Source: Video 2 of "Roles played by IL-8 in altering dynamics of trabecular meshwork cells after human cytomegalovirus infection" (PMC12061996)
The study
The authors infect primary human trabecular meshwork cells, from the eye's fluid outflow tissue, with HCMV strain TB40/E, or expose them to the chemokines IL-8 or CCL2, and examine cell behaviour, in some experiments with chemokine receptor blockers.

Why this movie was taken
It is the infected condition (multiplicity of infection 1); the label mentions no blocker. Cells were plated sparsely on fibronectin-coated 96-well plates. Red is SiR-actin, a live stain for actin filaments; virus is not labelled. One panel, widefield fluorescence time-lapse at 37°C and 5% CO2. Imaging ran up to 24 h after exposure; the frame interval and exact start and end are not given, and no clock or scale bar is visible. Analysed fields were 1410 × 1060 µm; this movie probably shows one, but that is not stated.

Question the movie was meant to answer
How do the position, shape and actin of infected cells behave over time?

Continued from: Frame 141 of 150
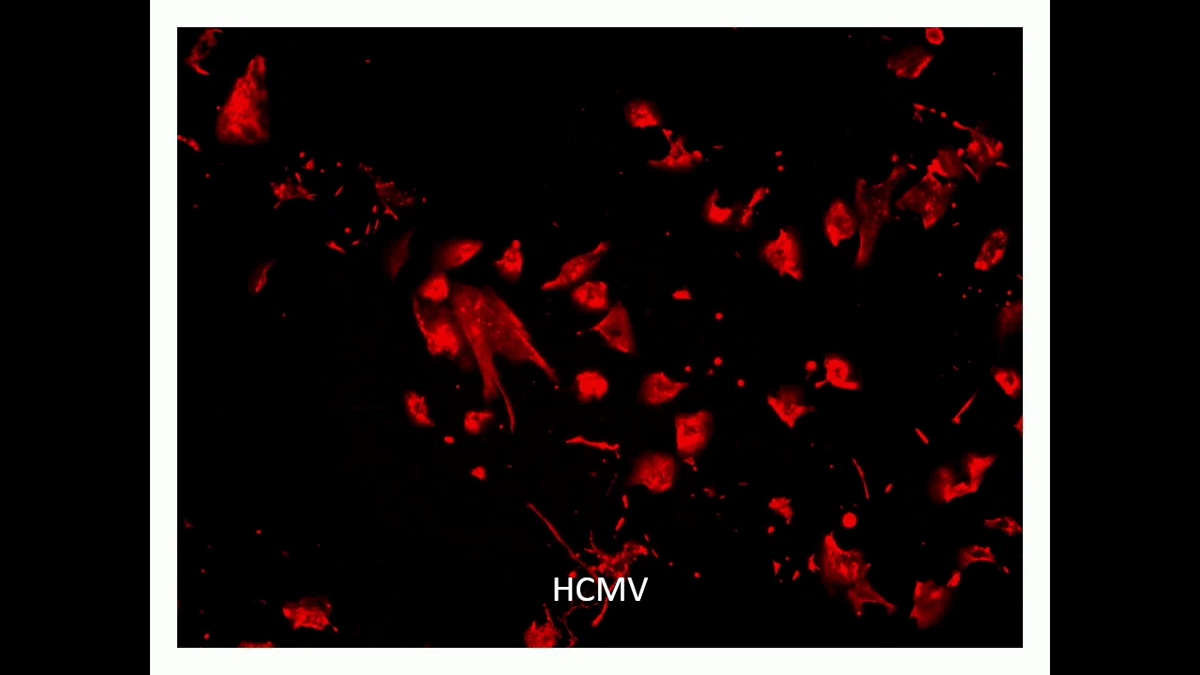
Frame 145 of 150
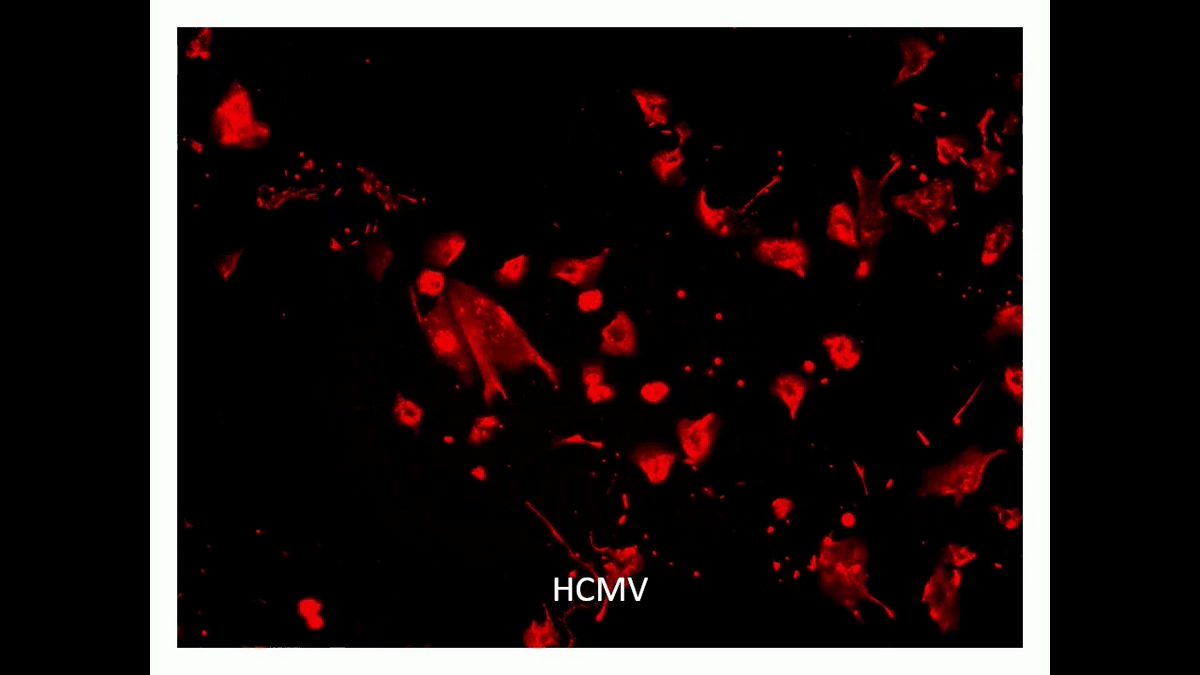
Rounding and tail release have resumed together. At lower left, a spread cell has become two touching spheres, probably in cytokinesis. Below the triangular cell, a notched body is now two abutting lobes, which could be daughters, although an earlier pinch like this proved not to be division. Two nearby cells have rounded into smooth, bright bodies; mitotic entry, contraction and death all fit.

The parallel-bundled cell finally withdrew its long lower tail to a short forked stub without leaving a tip, while its side arm held, so one anchor yielded before the other. The triangular cell again resorbed its pointed arm.

The slender piece beside the crescent cell has thinned into a beaded thread, favouring a severed or stretched tail over a daughter. The ring-like cell compacted while its small sphere stayed put, supporting shedding. At upper left, the two branched patches are what remains of the pair from the earlier two-lobed body; both are now thin and frayed, one lying over threads it had left, so these daughters may be dying, although an earlier beaded cell recovered. The round body at lower right has kept its place and round outline since it formed, while other rounded cells divided or respread within an image or two, so it is probably a dead cell or an inert remnant.

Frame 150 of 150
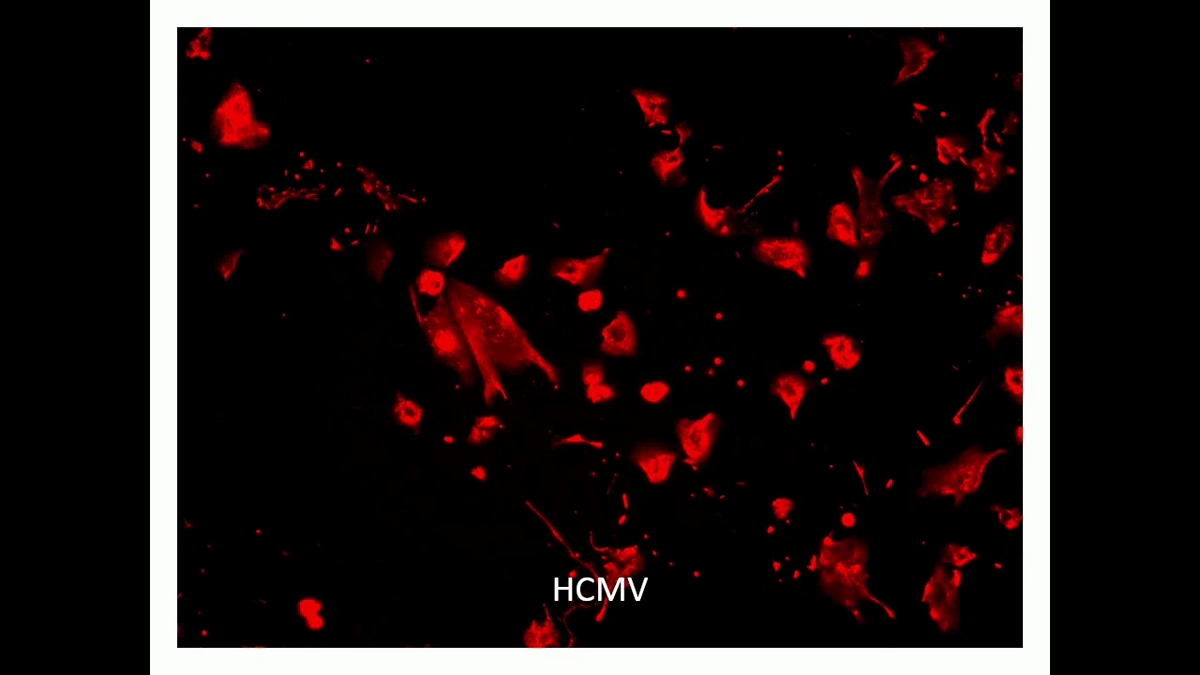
The cells show no resolvable change: the two touching spheres at lower left, the smooth bright bodies near the triangular cell, the parallel-bundled cell's remaining arms and the shed fragments all match the previous image. This is almost certainly the last time point held until the movie ends, not cells settling.

The latest roundings therefore stay unresolved, because no respreading daughters, blebbing or breakup can be seen. Across the movie, cells exposed to HCMV kept dividing, contracting, respreading and crawling, often tearing off actin-rich tails but sometimes releasing them cleanly, with no obvious shared direction. That fits adhesion release lagging behind actomyosin pulling, probably from cell to cell and site to site. The study's matched movie labelled Media shows the same behaviours, including division, shed tails and broad cells with parallel bundles, so none of them is specific to the virus. An effect on how fast cells move would need tracked replicate fields, receptor-blocked cells and a marker of which cells are infected.

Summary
Trabecular meshwork cells grip fibronectin through adhesions, probably integrin-based, extend by polymerizing actin and, presumably, retract by myosin contraction. The movie holds 25 images for six frames each; companion movies advance a counter by one per image, so these are probably hourly images over 24 h. At frame 1 the cells were sparse, mostly spindle-shaped, triangular or multipolar. By frames 25–49 many had compacted while arms stretched, beaded or snapped, leaving actin-positive tips; at least one shed rod was apparently picked up again. Other cells respread or released tails cleanly, so retraction was part of a repeated cycle. Mitotic rounding appeared at frame 49 and two daughters at frame 61; about ten divisions or likely divisions followed by frame 109, with daughters crawling apart. Touching spheres at frame 115 became one body by frame 133; those at frame 145 stayed unresolved. One upper-left pair frayed by frame 145, and a lower-right body stayed a fixed sphere from frame 97, probably dead. One broad cell kept parallel bundles until it withdrew its long tail by frame 145. Cell-sized objects rose from about 27 to 42. SiR-actin signal rose throughout, also in the Media movie, so brightness does not measure actin content.

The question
The movie answers partly. Cells in the HCMV-exposed culture changed position without a shared direction and alternated between spread, branched, compact and rounded shapes. Actin moved with these changes: it marked edges and tails, formed long bundles, and remained in abandoned pieces. Frames 1, 25 and 49 show early compaction and shedding; 61, 73 and 85 division and dispersal; 133, 139 and 145 continued retraction and release. The matched Media movie shows the same repertoire. Automated linking gave a median step near 17 µm per image here and 15 in Media: a small difference in the expected direction, from one field each, with division and shape change included, so it does not test a viral effect. Infected cells cannot be identified.

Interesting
1. Cells divided despite viral exposure, as they did in Media. HCMV delays its gene expression in S/G2 cells until they divide (PMC2936547), so infected and uninfected cells could both divide. The pair that became one body might reflect failed cytokinesis, with low confidence. A nuclear marker, then viral IE1 staining of the same cells, would test both.

2. Cells left durable actin-rich tails, some lasting many hours. Other trabecular meshwork cells cleave anchored filopodial tips as they retract (PMC7693753); these larger pieces may arise similarly or be migrasome-like. Shedding is certain, and its presence in Media argues that virus is not required; its function is unknown. SiR-actin can stabilize filaments. Low-dye controls, paxillin imaging, myosin inhibition, and migrasome and viral staining would help.

3. One broad cell kept prominent bundles while many neighbours became compact. Similar broad cells persist in Media, so infection is not needed to explain it; it could be myofibroblast-like, senescent or polyploid. Alpha-smooth muscle actin, DNA content and senescence markers in that tracked cell, with traction microscopy, would distinguish these.

